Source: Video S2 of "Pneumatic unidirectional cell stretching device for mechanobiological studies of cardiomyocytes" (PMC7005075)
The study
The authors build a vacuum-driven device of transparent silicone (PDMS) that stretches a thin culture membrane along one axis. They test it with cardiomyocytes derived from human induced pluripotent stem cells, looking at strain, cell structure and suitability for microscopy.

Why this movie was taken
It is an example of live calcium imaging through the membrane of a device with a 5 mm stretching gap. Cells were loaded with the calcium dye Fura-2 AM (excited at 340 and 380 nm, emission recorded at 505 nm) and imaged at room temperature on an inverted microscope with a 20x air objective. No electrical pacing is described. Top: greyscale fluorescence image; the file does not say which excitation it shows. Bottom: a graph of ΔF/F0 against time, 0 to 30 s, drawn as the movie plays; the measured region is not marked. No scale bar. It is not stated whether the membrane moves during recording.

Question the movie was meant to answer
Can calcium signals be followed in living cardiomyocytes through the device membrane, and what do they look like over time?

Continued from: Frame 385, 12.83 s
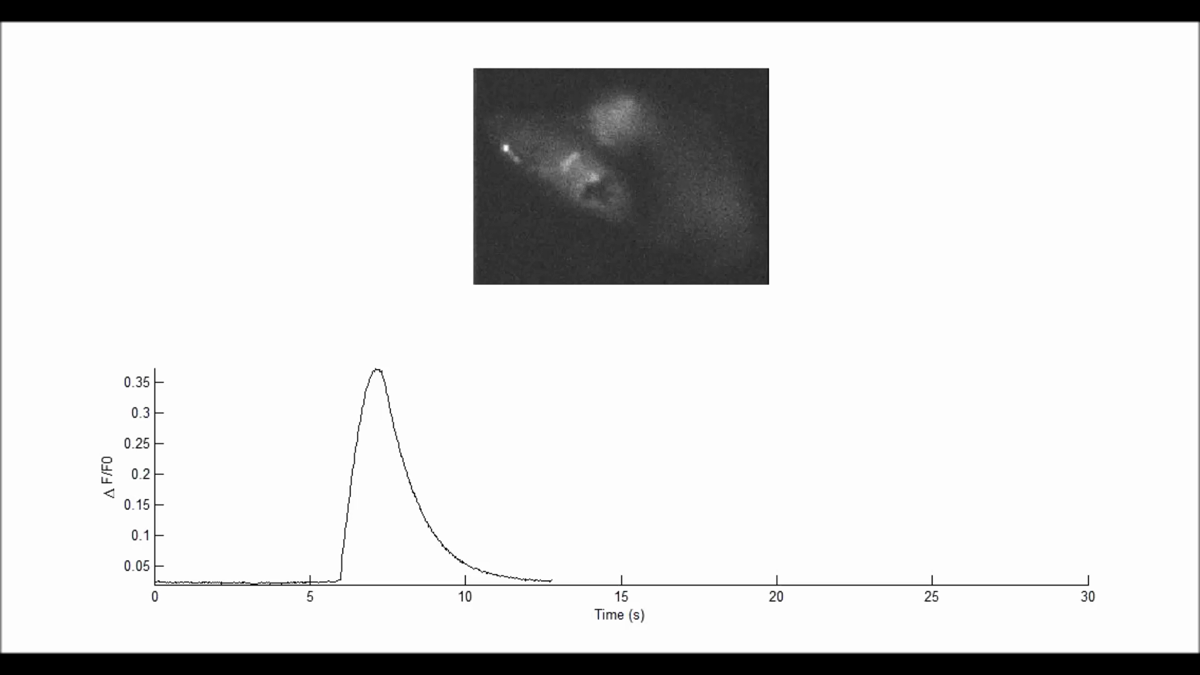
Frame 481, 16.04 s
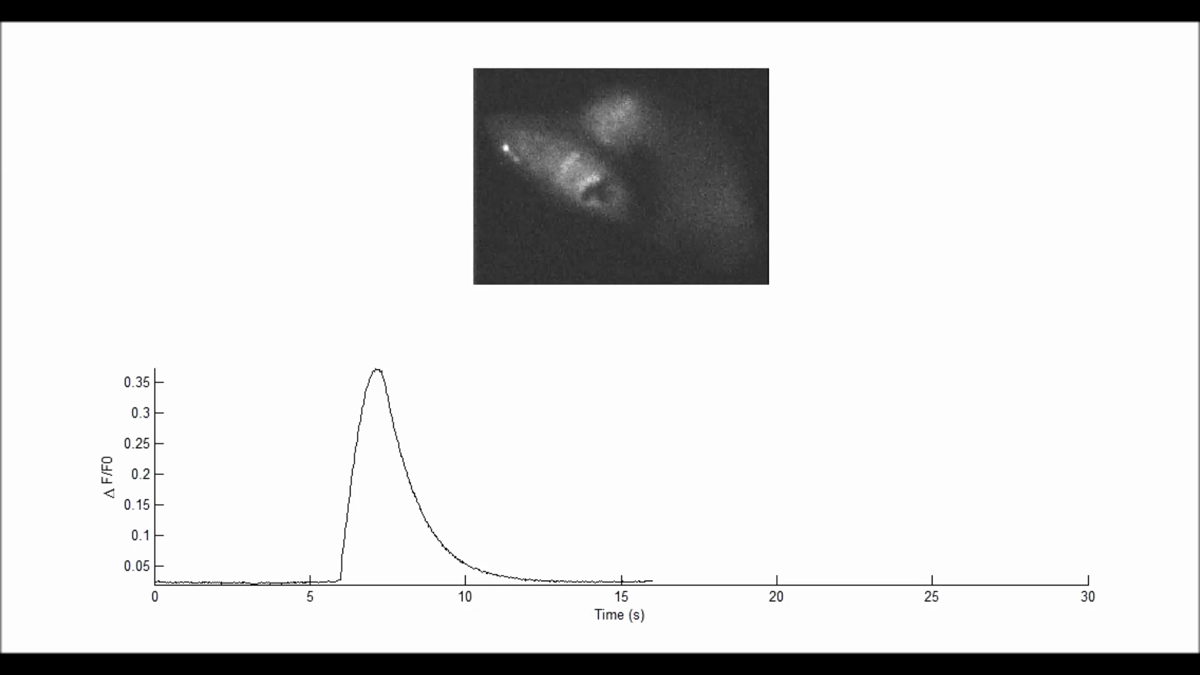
The spindle-shaped cell goes through a second late-diastolic calcium rise while the group finishes recovering and rests. From about 14.5 s its cytoplasm brightens gradually, gaining about 40% over rest in the tapered half, and the rounded neighbour gains a few percent over the last second. The diffuse cell and the background stay level, so a lamp fluctuation is ruled out. ΔF/F0 holds near 0.025 and lifts only at the very end, as expected if it mainly reports the diffuse cell.

The spindle cell also flashes locally about twenty times. Several flashes reuse earlier sites, including the pocket rim near 12.95 s; another beside the bar at 13.36 s appears within one sample and fades over about 0.3 s. Repeated release at the same sites is typical of sparks in iPSC-derived cardiomyocytes (PMC3567046). These releases probably feed the slow rise, and sodium-calcium exchange could turn that rise into a pacemaking current, though this cannot be seen here.

The same sequence preceded the first transient, so the cell may be close to threshold again, about 10 s after that onset. The brightness of the spindle cell alone does not show that it will fire first. Its outline and bright spot stay put, so contraction is not evident.

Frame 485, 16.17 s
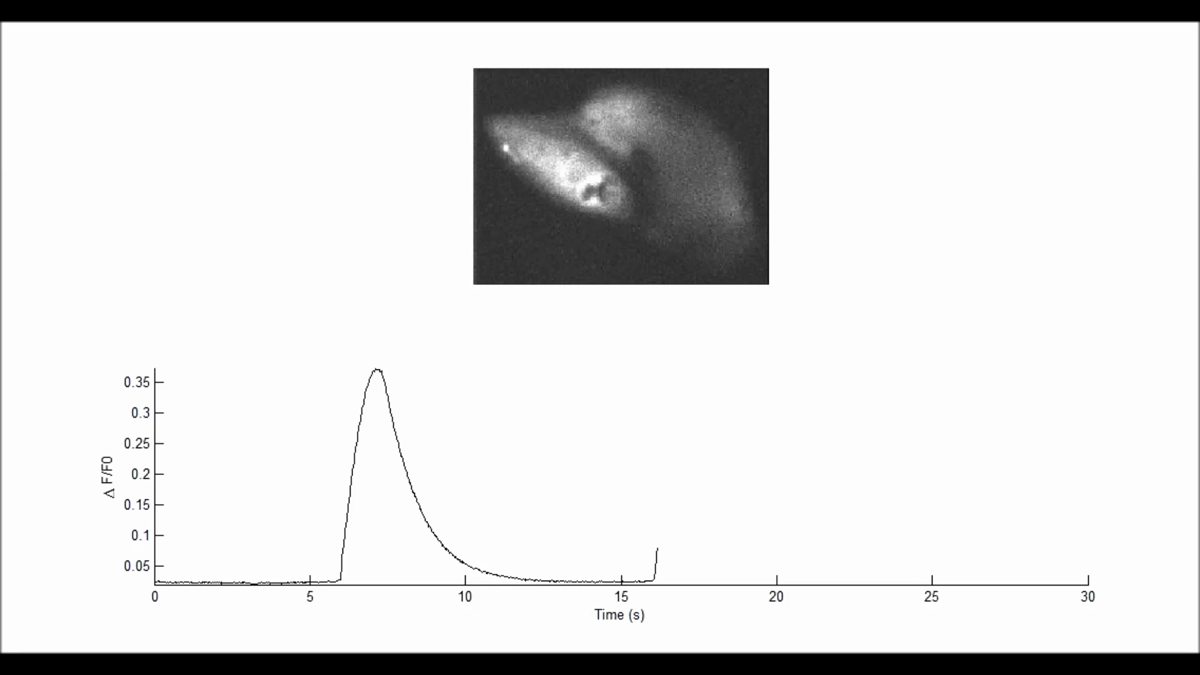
The group has launched a second calcium transient: ΔF/F0 leaves its resting 0.025 and reaches about 0.08 in roughly 0.1 s. Onset comes about 10.1 s after the first, and the initial jump is nearly the same size, so the stores have probably refilled and the release machinery has recovered. Two events give only one interval, so a regular rhythm is not yet shown.

Fura-2 jumps in the spindle-shaped cell, its rounded neighbour and the diffuse region within the same 0.07 s, although the spindle cell then brightens faster. This fits a shared action potential. The spindle cell's slow rise came first, but no lead is resolved in the abrupt upstroke itself, so it may have helped to set the timing without being the only trigger.

The neighbour and diffuse region now form one continuous arch, so they may be a single cell rather than the two I described. A faint veil joining it to the spindle cell suggests contact, but could be out-of-focus light.

The bright spot holds its place while the pocket again narrows as the cytoplasm around it brightens; the cell does not shorten.

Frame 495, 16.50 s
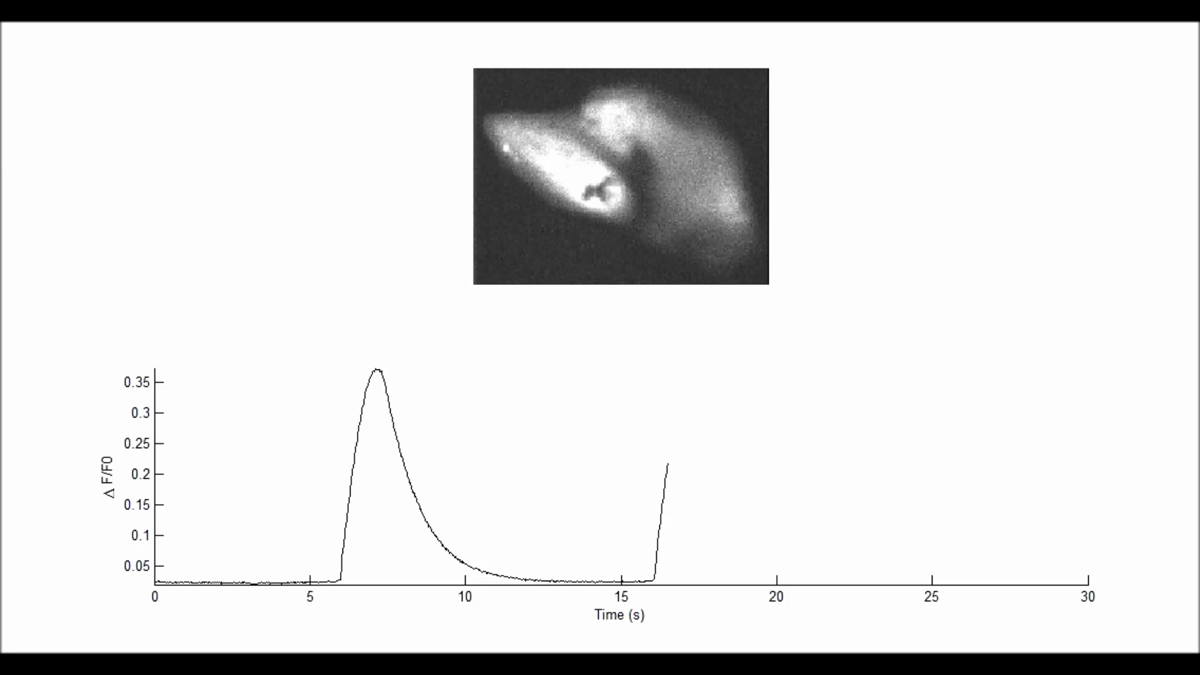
The cells are repeating the first calcium upstroke almost exactly in the trace. ΔF/F0 climbs from 0.08 to about 0.22 in a third of a second, close to the rise between 6.08 and 6.41 s, and it has not visibly peaked. After about 10 s, the stores have probably refilled and the L-type channels and ryanodine receptors recovered enough to produce a similar net release. A spontaneous release from an overloaded store would be less likely to give such a matched slope, so a shared action potential remains favoured.

Within the arch-shaped neighbour the rise is again graded: the rounded end passes half of its rise in about 0.2 s, the body in about 0.3 s and the far side only after 0.4 s, although all had started together. The signal trails most in the lower far side, which fits a common electrical start followed by slower release or slower inward spread there. The spindle-shaped cell's thick middle nears display white, so its own rise may be underestimated.

The bright spot stays put, while the pocket again narrows and appears slightly displaced from it. This repeat links the change to calcium, but glare from bright cytoplasm and local contractile pull both remain possible; the cell does not clearly shorten.

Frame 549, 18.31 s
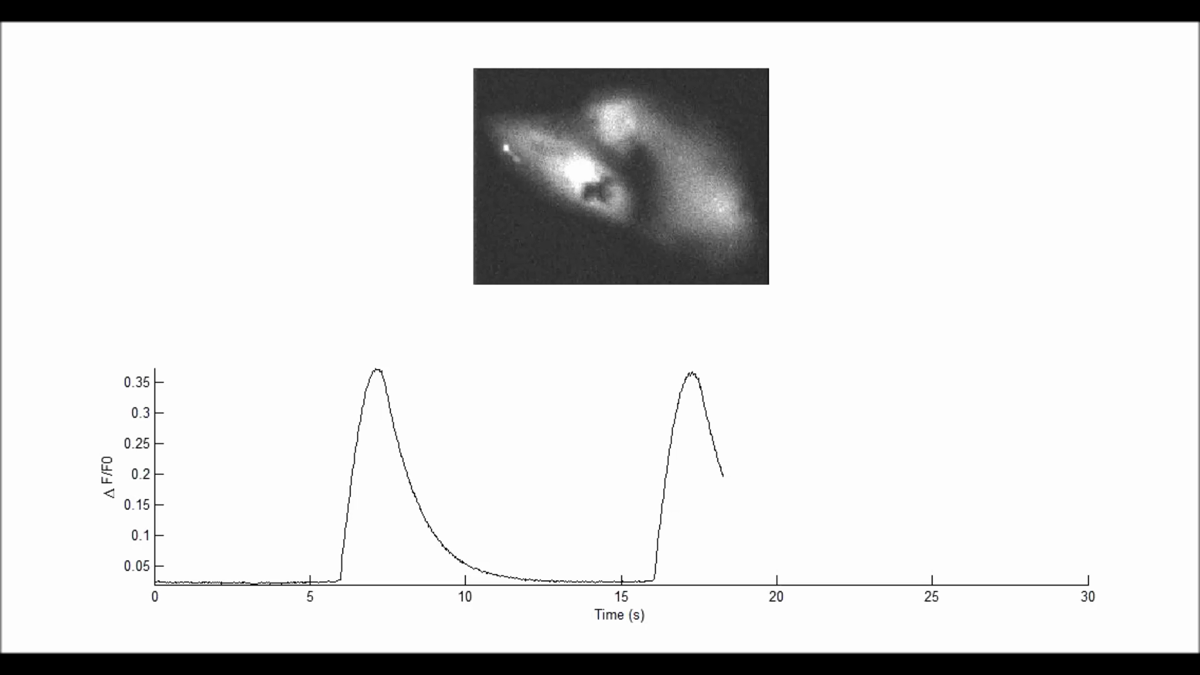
The cells complete a second release and switch to net calcium removal. ΔF/F0 peaks at about 0.365 near 17.25 s, against about 0.37 near 7.1 s, then falls to just under 0.20. In the arch-shaped neighbour, which the trace follows most closely, release and early decline almost repeat the first event.

The spindle-shaped cell does not recover as it did before. Just over 2 s after onset, its tapered half and thick middle hold about a third more signal than at the same point of the first cycle, whereas the arch differs by only a few percent. The tapered half still fades before the arch's far side, but SERCA and the sodium-calcium exchanger are probably clearing calcium more slowly in this cell, or leak from its store continues. A brighter cell from focus drift is less likely, because the peak of its tapered half did not rise.

The far side again peaks late. Since its onset was shared, slower release there is likelier than later electrical activation.

The bright patch beside the pocket persists again and is plausibly the nucleus. The pocket widens as the cytoplasm dims, favouring glare over contraction. The arch's edge dims before its interior, which can look like drawing in without any movement.

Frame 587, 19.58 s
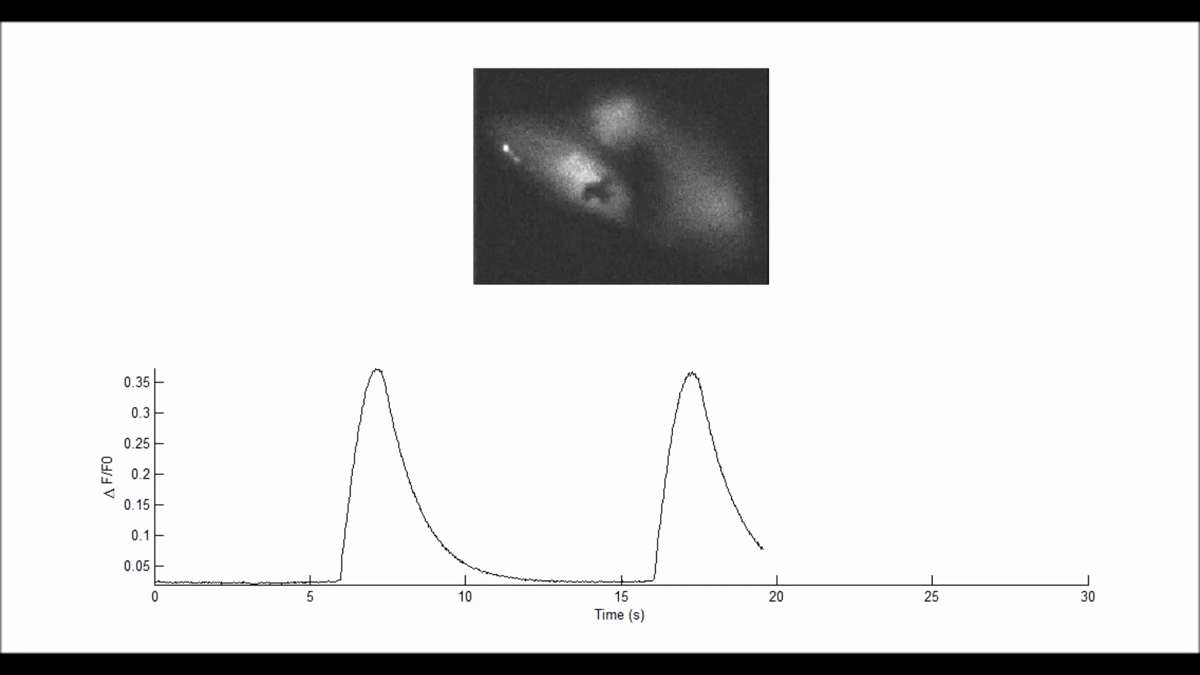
The arch-shaped neighbour clears its second calcium load at almost the same rate as the first, but the spindle-shaped cell is slower. ΔF/F0 falls from just under 0.20 to just under 0.08 with a time constant near 1.1 s, as before, and both ends of the arch track their first decline. In the spindle cell, the signal 3.5 s after onset is about a third to a half higher than at that point of the first cycle, and the tapered half's time constant has lengthened from about 0.6 to 0.75 s. SERCA or sodium-calcium exchange there may be working less effectively, or leak through ryanodine receptors may oppose them. The trace misses this because it hardly represents the spindle cell.

The patch beside the pocket is slowest of all, taking nearly 1.5 s longer than before to lose half of its rise or more. A nucleus, which depends on the surrounding cytoplasm to remove its calcium, would amplify the delay in this way.

The arch's far side falls more slowly than its rounded end as well as peaking later. The rounded end finishes brighter because it already held more dye signal at rest. There is no second release, and contraction remains undemonstrated.

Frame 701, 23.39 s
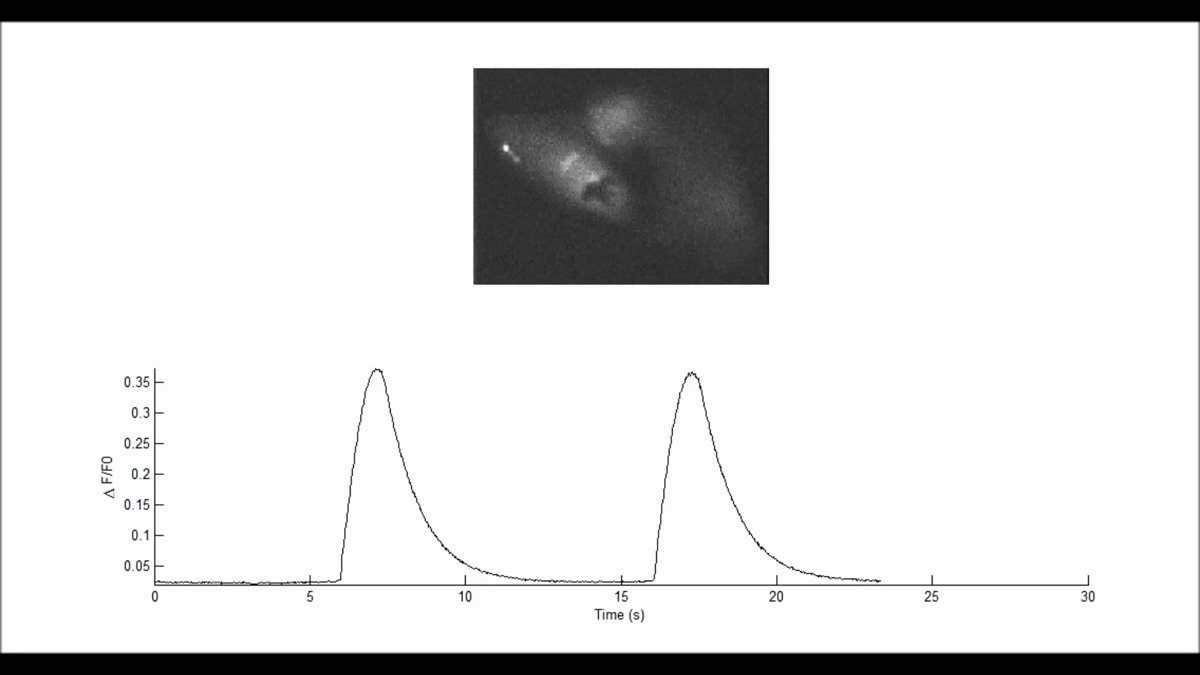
The arch-shaped neighbour finishes its second cycle near diastole, but the spindle-shaped cell settles at a higher resting signal. ΔF/F0 eases from just under 0.08 to about 0.026 with a time constant near 1.1 s, as after the first transient. About 7 s after onset, the spindle cell's cytoplasm is some 20 to 25% brighter than at that stage of the first cycle, while the arch is almost unchanged. With its slower decline, this suggests raised diastolic calcium in that cell, from weaker removal or a leakier store. The bar keeps its contrast, so focus drift is unlikely, but one excitation wavelength cannot wholly exclude a change in dye.

The far side of the arch almost disappears while its rounded end stays visible, so most of the far side's signal followed calcium. With the glow joining them gone, it is again open whether they are one cell or two.

In the spindle cell, the short bar and pocket rim return where they were after the first event, marking stable structures. The bar lies beside or across the likely nucleus, so it may be organelles above or below it. Only a few weak local flashes return after 22.8 s. No early third release or whole-cell length change appears.

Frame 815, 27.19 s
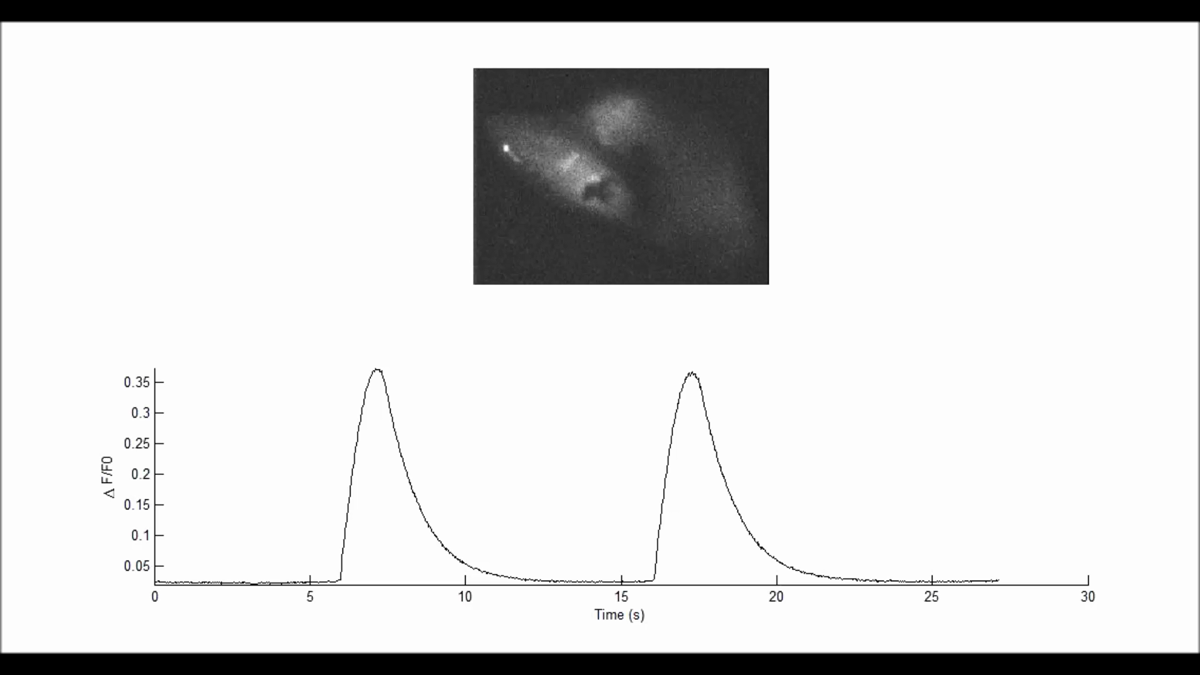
The spindle-shaped cell and its rounded neighbour slowly raise their diastolic calcium again while the group rests. ΔF/F0 stays near 0.025 and creeps up by only about 0.002. Fura-2 in the spindle cell's tapered half and middle climbs over the last 1 to 2 s, and the rounded neighbour climbs with it over about the last second, both well beyond noise; the far region and the background stay level. As brighter cytoplasm surrounds it, the bar near the middle stands out less.

This is the third such slow rise, and the two earlier ones ended in a group transient, so it is probably part of spontaneous pacemaking and not yet an upstroke. It starts here from a higher resting level in the spindle cell.

Fewer local flashes accompany it: about five in this interval against about twenty before the second transient. The store may hold less releasable calcium or its ryanodine receptors may be slower to recover, but the brighter background could also hide small events. The slow rise therefore need not come only from visible flashes; slow calcium entry could contribute.

More than 11 s have passed since the second onset, against 10 s before, so the timing is slow and variable. The cell does not visibly shorten.

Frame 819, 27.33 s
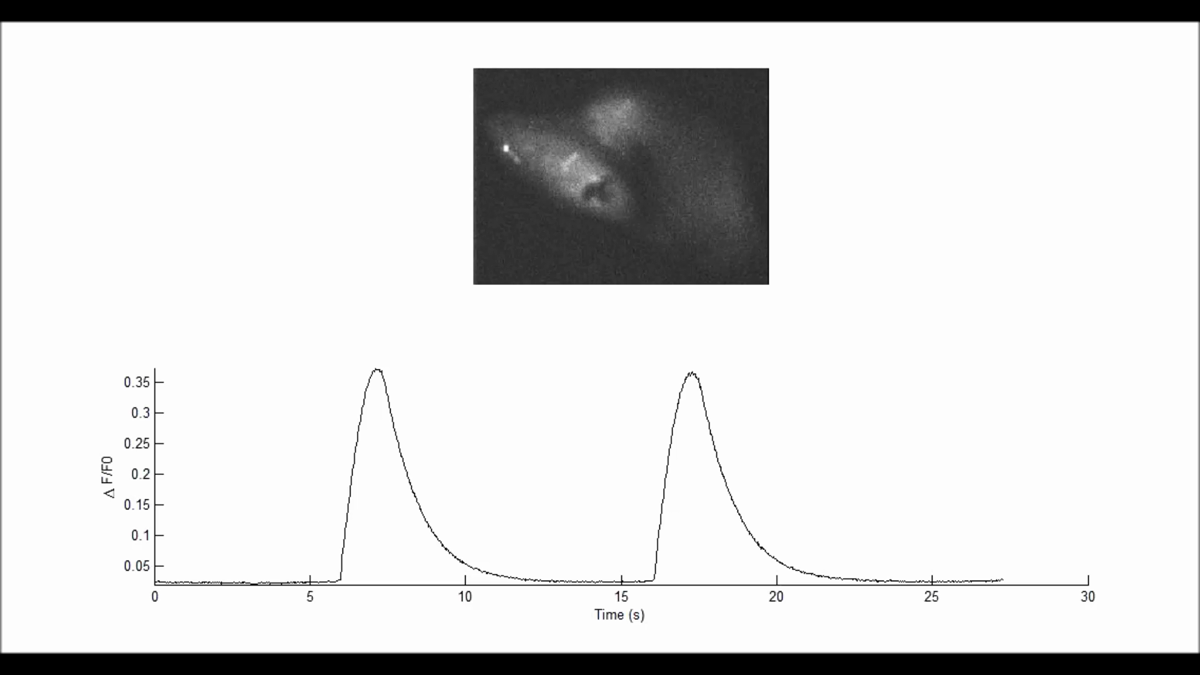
The group has not yet fired, but the spindle-shaped cell and its rounded neighbour continue their late-diastolic calcium rise. Over this interval, Fura-2 in the spindle cell's tapered half and in the rounded neighbour climbs by a further few percent in every sample, a small but consistent step beyond the noise. ΔF/F0 stays between about 0.025 and 0.03, and the far region barely moves. The jump to 0.08 that opened the earlier transients is still missing.

A local flash appears in the spindle cell near 27.26 s at a site that had flashed several times before, probably another small release through ryanodine receptors. In pacemaker cells, releases like this draw inward current through the sodium-calcium exchanger and push the membrane toward threshold (PMC5562330); the steady climb here is what such a mechanism would produce, but a slow calcium entry driven by depolarisation would look the same.

The pause now exceeds 11 s, already longer than the previous onset interval of about 10 s, so spontaneous timing is probably variable. The spot, bar and pocket keep their spacing, with no sign of shortening.

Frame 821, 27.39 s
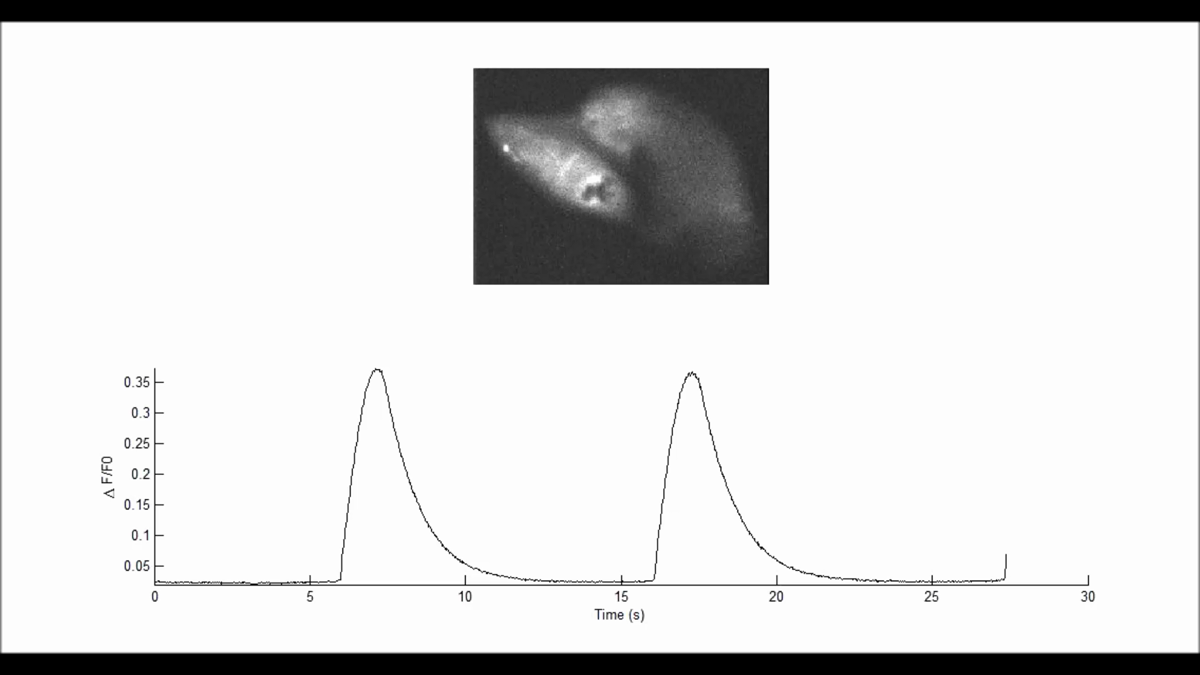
The whole group has now fired a third calcium transient: ΔF/F0 jumps from about 0.03 to 0.07 within 0.07 s. Onset comes about 11.3 s after the second, against 10 s before, so the spontaneous timing is slow and variable. The abrupt start again fits a synchronised trigger, probably an action potential opening L-type channels and recruiting ryanodine receptors.

Fura-2 brightens in the spindle-shaped cell, the rounded neighbour and the far region alike within this single step, while the background stays dark. Diffusing calcium waves usually cover only a few micrometres in such a time, so electrical spread through gap junctions is favoured. As in both earlier transients, no cell leads the abrupt jump at this sampling. The slow rise that preceded it in the spindle cell and the rounded neighbour, but hardly in the far region, points to those two as the likelier place where threshold is approached, without proving it.

The pocket is reshaped almost at once while the bright spot stays put. Shortening normally lags calcium, so glare from brighter cytoplasm is likelier than contraction.

